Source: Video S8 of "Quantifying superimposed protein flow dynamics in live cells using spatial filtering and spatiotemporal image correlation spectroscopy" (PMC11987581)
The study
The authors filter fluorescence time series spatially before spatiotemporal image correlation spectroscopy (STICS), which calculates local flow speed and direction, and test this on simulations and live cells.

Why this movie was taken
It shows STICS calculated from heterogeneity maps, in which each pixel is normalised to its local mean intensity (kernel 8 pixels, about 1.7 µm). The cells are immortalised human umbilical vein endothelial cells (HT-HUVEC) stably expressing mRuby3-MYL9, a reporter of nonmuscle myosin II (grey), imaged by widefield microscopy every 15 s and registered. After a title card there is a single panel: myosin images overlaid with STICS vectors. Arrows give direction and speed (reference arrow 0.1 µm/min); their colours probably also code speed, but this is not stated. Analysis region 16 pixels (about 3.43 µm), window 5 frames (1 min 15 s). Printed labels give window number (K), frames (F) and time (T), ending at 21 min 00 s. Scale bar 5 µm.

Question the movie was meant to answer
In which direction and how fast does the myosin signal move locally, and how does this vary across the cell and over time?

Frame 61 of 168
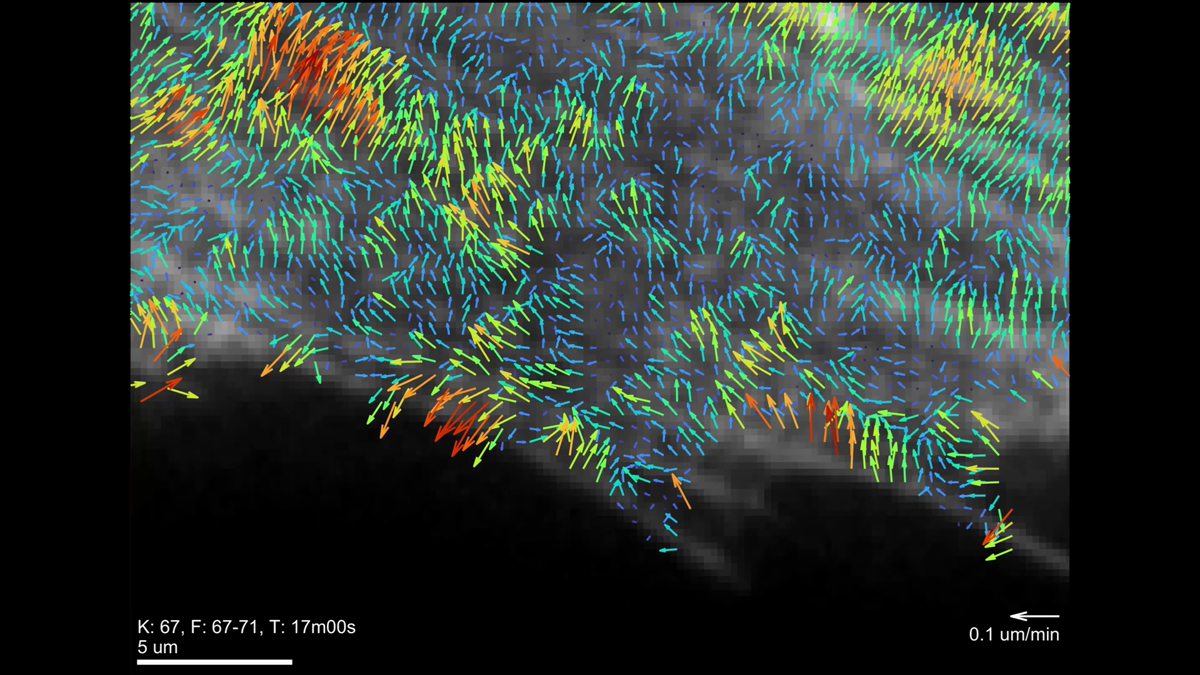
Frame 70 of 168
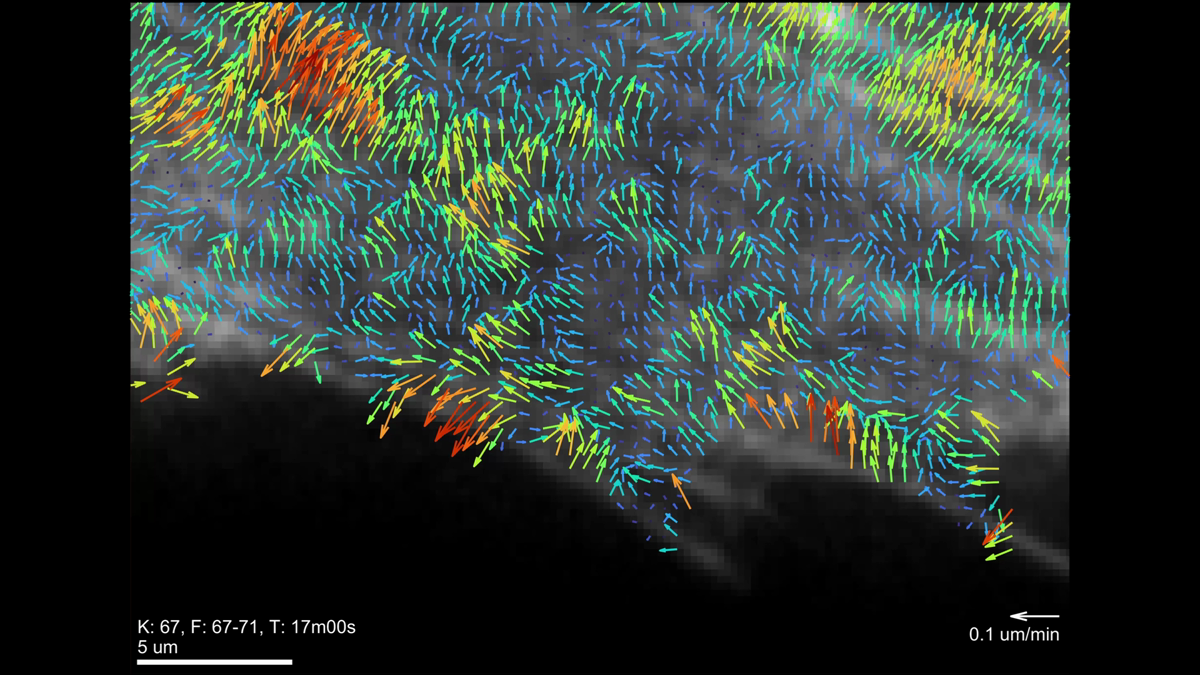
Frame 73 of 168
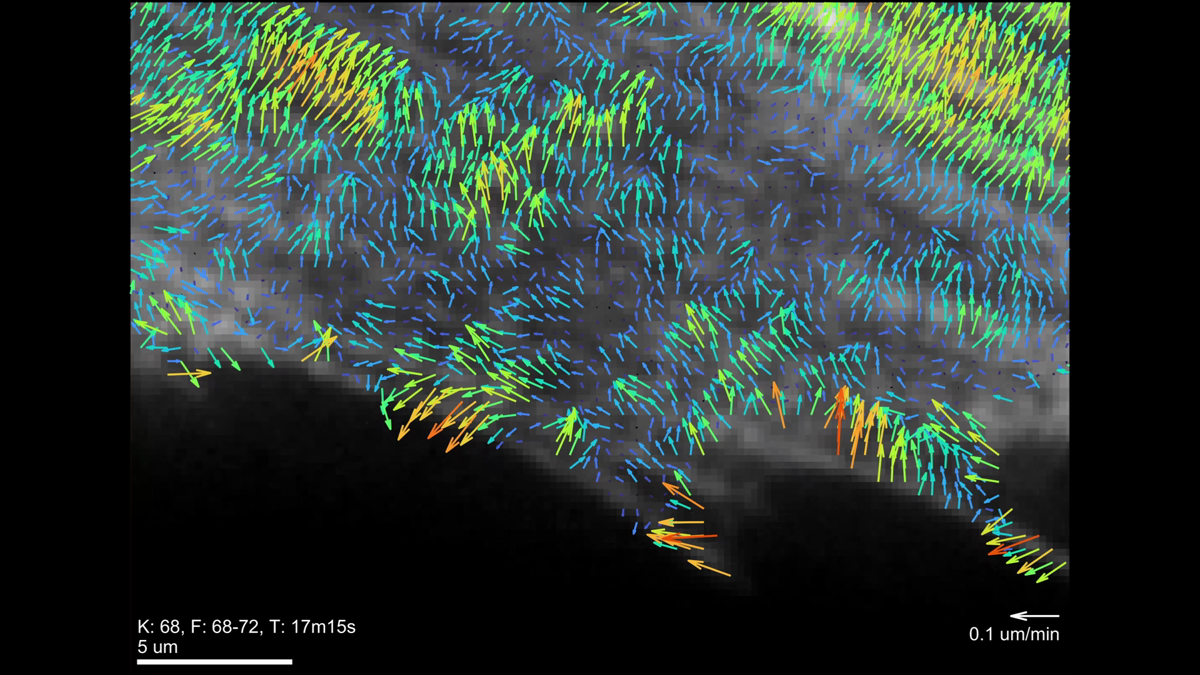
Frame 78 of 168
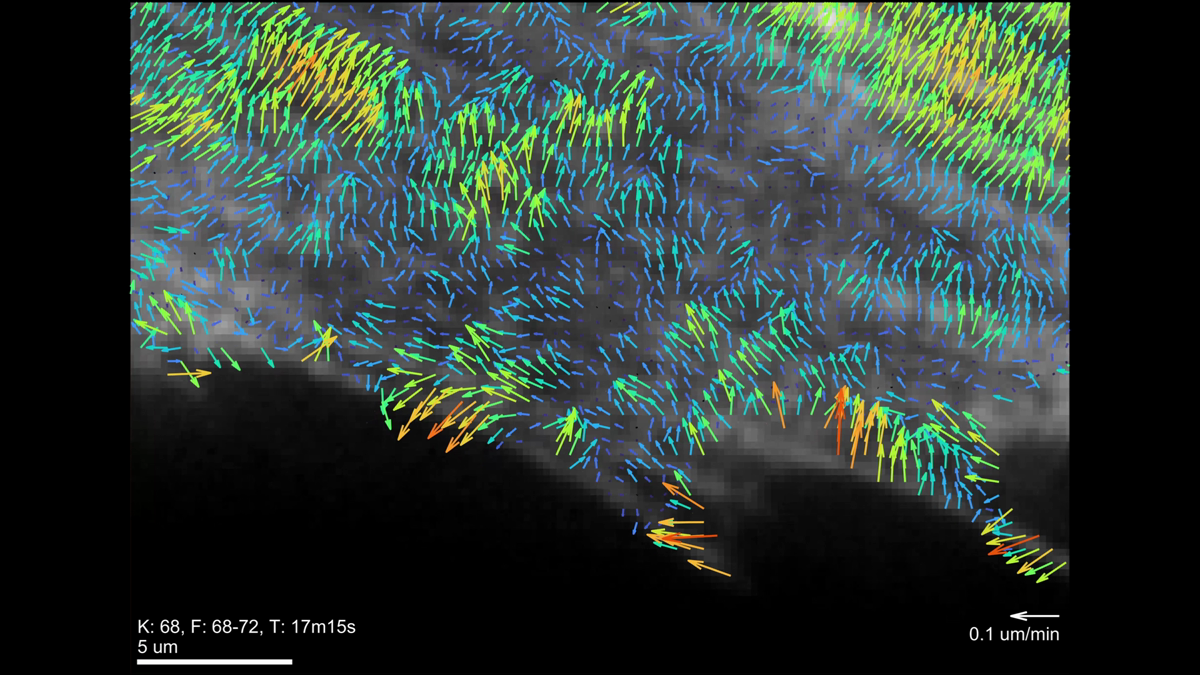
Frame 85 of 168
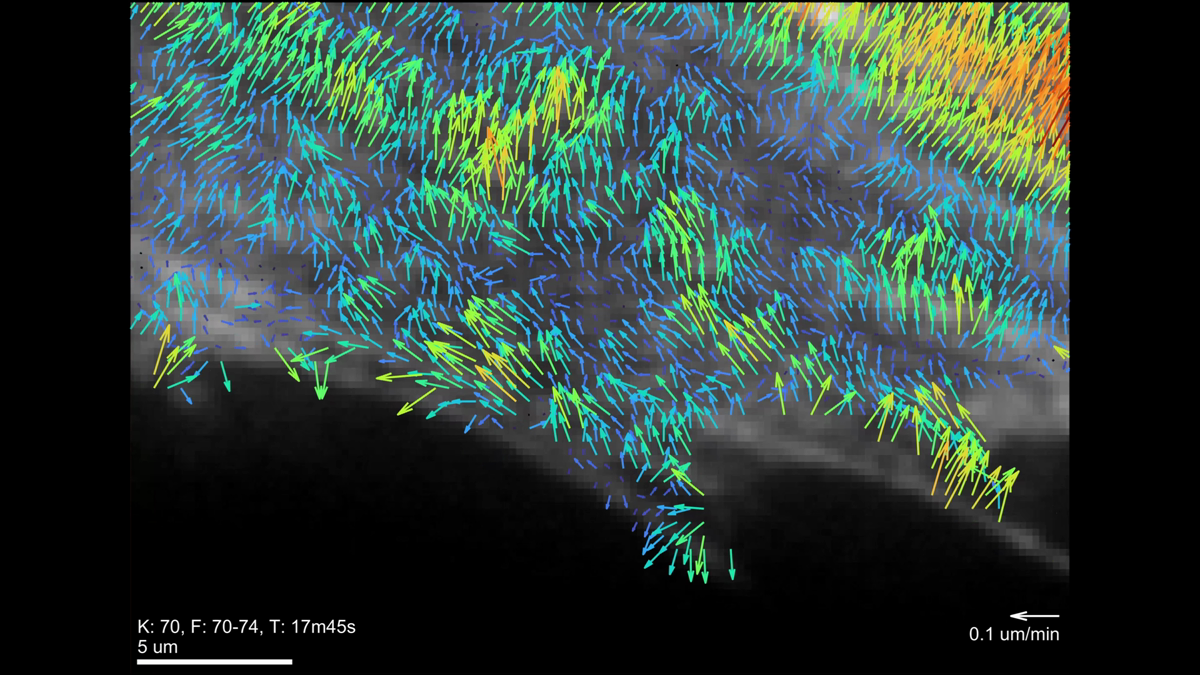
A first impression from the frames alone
The fastest movement in the field is largely missing from the flow map. Seen: the inner flank withdraws about 2 µm over the four minutes of clock time, a mean of about 0.5 µm/min. Accepted vectors peak near 0.16 µm/min. Much of the myosin-rich projection base has no vectors, and from about 19 min 00 s the accepted vectors on the projection stop abruptly part-way across it. Inference: either STICS rejects or underestimates the fastest region, or the bay deepens by a process that moves little myosin pattern, such as membrane peeling away or loss of thin cortex while a strand stays behind. The two readings give very different biology, and the second would mean that edge retraction is uncoupled from myosin flow.

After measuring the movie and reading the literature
Flow map under-reads myosin at a retracting spike
In one cell a spike at the edge pulls back about 2 µm in four minutes and all 11 myosin streaks followed along it also move inward, though 3 of the 4 nearest the edge are slower than the edge itself, so the small printed arrows there are probably an under-reading by the flow analysis, whose cause was not proved.

What could not be done comes first. The authors' larger-region version of this map was not opened, no control placed a still neighbour beside a moving flank, and no control was run for the larger region. The cause proposed below is therefore untested, and everything rests on one cell and one retraction.

The withdrawal is real. The same cell appears without arrows in s005, and the two films align. A middle, myosin-rich spike shortens and merges into the base while the outer spike stays. The bay corner moves at 0.5-0.7 µm/min; the outline of the arc moves at about 0.07 and the outer flank not at all. Fading and drift are too small to explain 2 µm.

The claim that the fastest region is missing is half right. The inner base is mostly covered by arrows (71-97% in 16 of 17 windows); the arc apex is nearly empty in all 17. The arc outline is slow, but its myosin pattern reads 0.25-0.35 µm/min in my analysis, so some fast pattern motion is indeed absent from the map. At the base the arrows are present but small, about 0.06 µm/min at the median and about 0.1 at the top.

Does myosin stay behind? All 11 tracked streaks move inward. Of the 4 within 1.3 µm of the edge, one matches the edge speed, two reach about 70% and one 42%. The lines are close together and background motion of about 0.18 µm/min in the interior was not removed. Complete uncoupling is unlikely; a partial lead of the edge is not excluded.

Under-reading by small windows is likely. On heterogeneity maps a 16-pixel region reads 0.10 µm/min at the flank and a 32-pixel region 0.33, although the latter may follow the outline. A frame shifted at 0.5 µm/min is read as 0.45 inside the cell and about 0.2 at the flank. Fibres under-read too, without any still neighbour, which suggests poor sensitivity to motion along bundles (inference). This does not explain the empty arc apex, where the small window worked in my hands; a speed or fit filter remains possible. Printed interior arrows are also slower than my estimate.

The parts of the paper read (Figs 3 and 4) do not mention the retraction, the gap or an acceptance rule; Figs 1, 2 and 5 were not viewed. This is a caution for reading such maps near an edge, with no good evidence for a new mode of retraction.

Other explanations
1. Edge withdrawal partly ahead of myosin (thin web lost, or membrane drawn in faster): as the main process about 0.15. For: 3 of 4 near tracks slower than the edge (42, 71, 72%); outer spike end stays while the bay deepens. Against: 11 of 11 tracks go inward and one matches the edge. No membrane or actin marker exists.
2. General mis-scaling or smoothing of printed arrows, not edge-specific: about 0.15. For: interior arrows also low against mine. Against: authors' full-field HM simulations at 500 nm/min return maxima of 510-550.
3. A speed cap or fit filter: cannot be excluded, about 0.1. Acceptance rules are not given; it could explain absent arrows at the arc apex, where pattern motion is fast.
4. Only dimming of haze: about 0.03. Bay background falls only 10.1 to 9.4 grey levels and a discrete spike shortens; against this, the dimmest threshold gives a smaller shift.
5. Drift: <0.02 for the 2 µm motion, since the outer flank is static and the fibres shift 0.42 µm.
Rivals 1-3 can act together with the main reading.

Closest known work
PMC11987581 (source; the only paper opened): same data; says bright features dominate STICS quadratically and that region size and immobile components matter. It does not test cell edges. Left as new: the measured gap between raw edge/myosin motion and printed arrows at one retracting spike, which is a technical caution.
Not opened, search abstracts only: PMC5062568 (STICS extension on podosome clusters; related method, different structure); PMC12849310 (detached Dictyostelium: actin and myosin II flow together, membrane components do not; no edge retraction described); PMC6635457 (RSK and myosin phosphatase control edge dynamics; background).
Contractile edge retraction and window/aperture bias in correlation methods are established knowledge. My six searches found no report of this exact case, which is weak evidence of absence.

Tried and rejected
Whole-map offset of arrows against image: judged by eye in overlays, not fitted. Gradient edge finding: unstable where spikes cross the line. First STICS run stopped on an indexing fault and was rerun; first drift script failed and was repeated. STICS on unfiltered decoded images reads only 0.03-0.05 µm/min at flank, arc and left spike with both 16 and 32 px, i.e. enlarging the region does not help there. A last script, coverage against distance from the edge, was refused because calls had run out. My first draft said that missing arrows do not mark fast motion; this was withdrawn because my own STICS reads fast pattern motion at the arc apex.

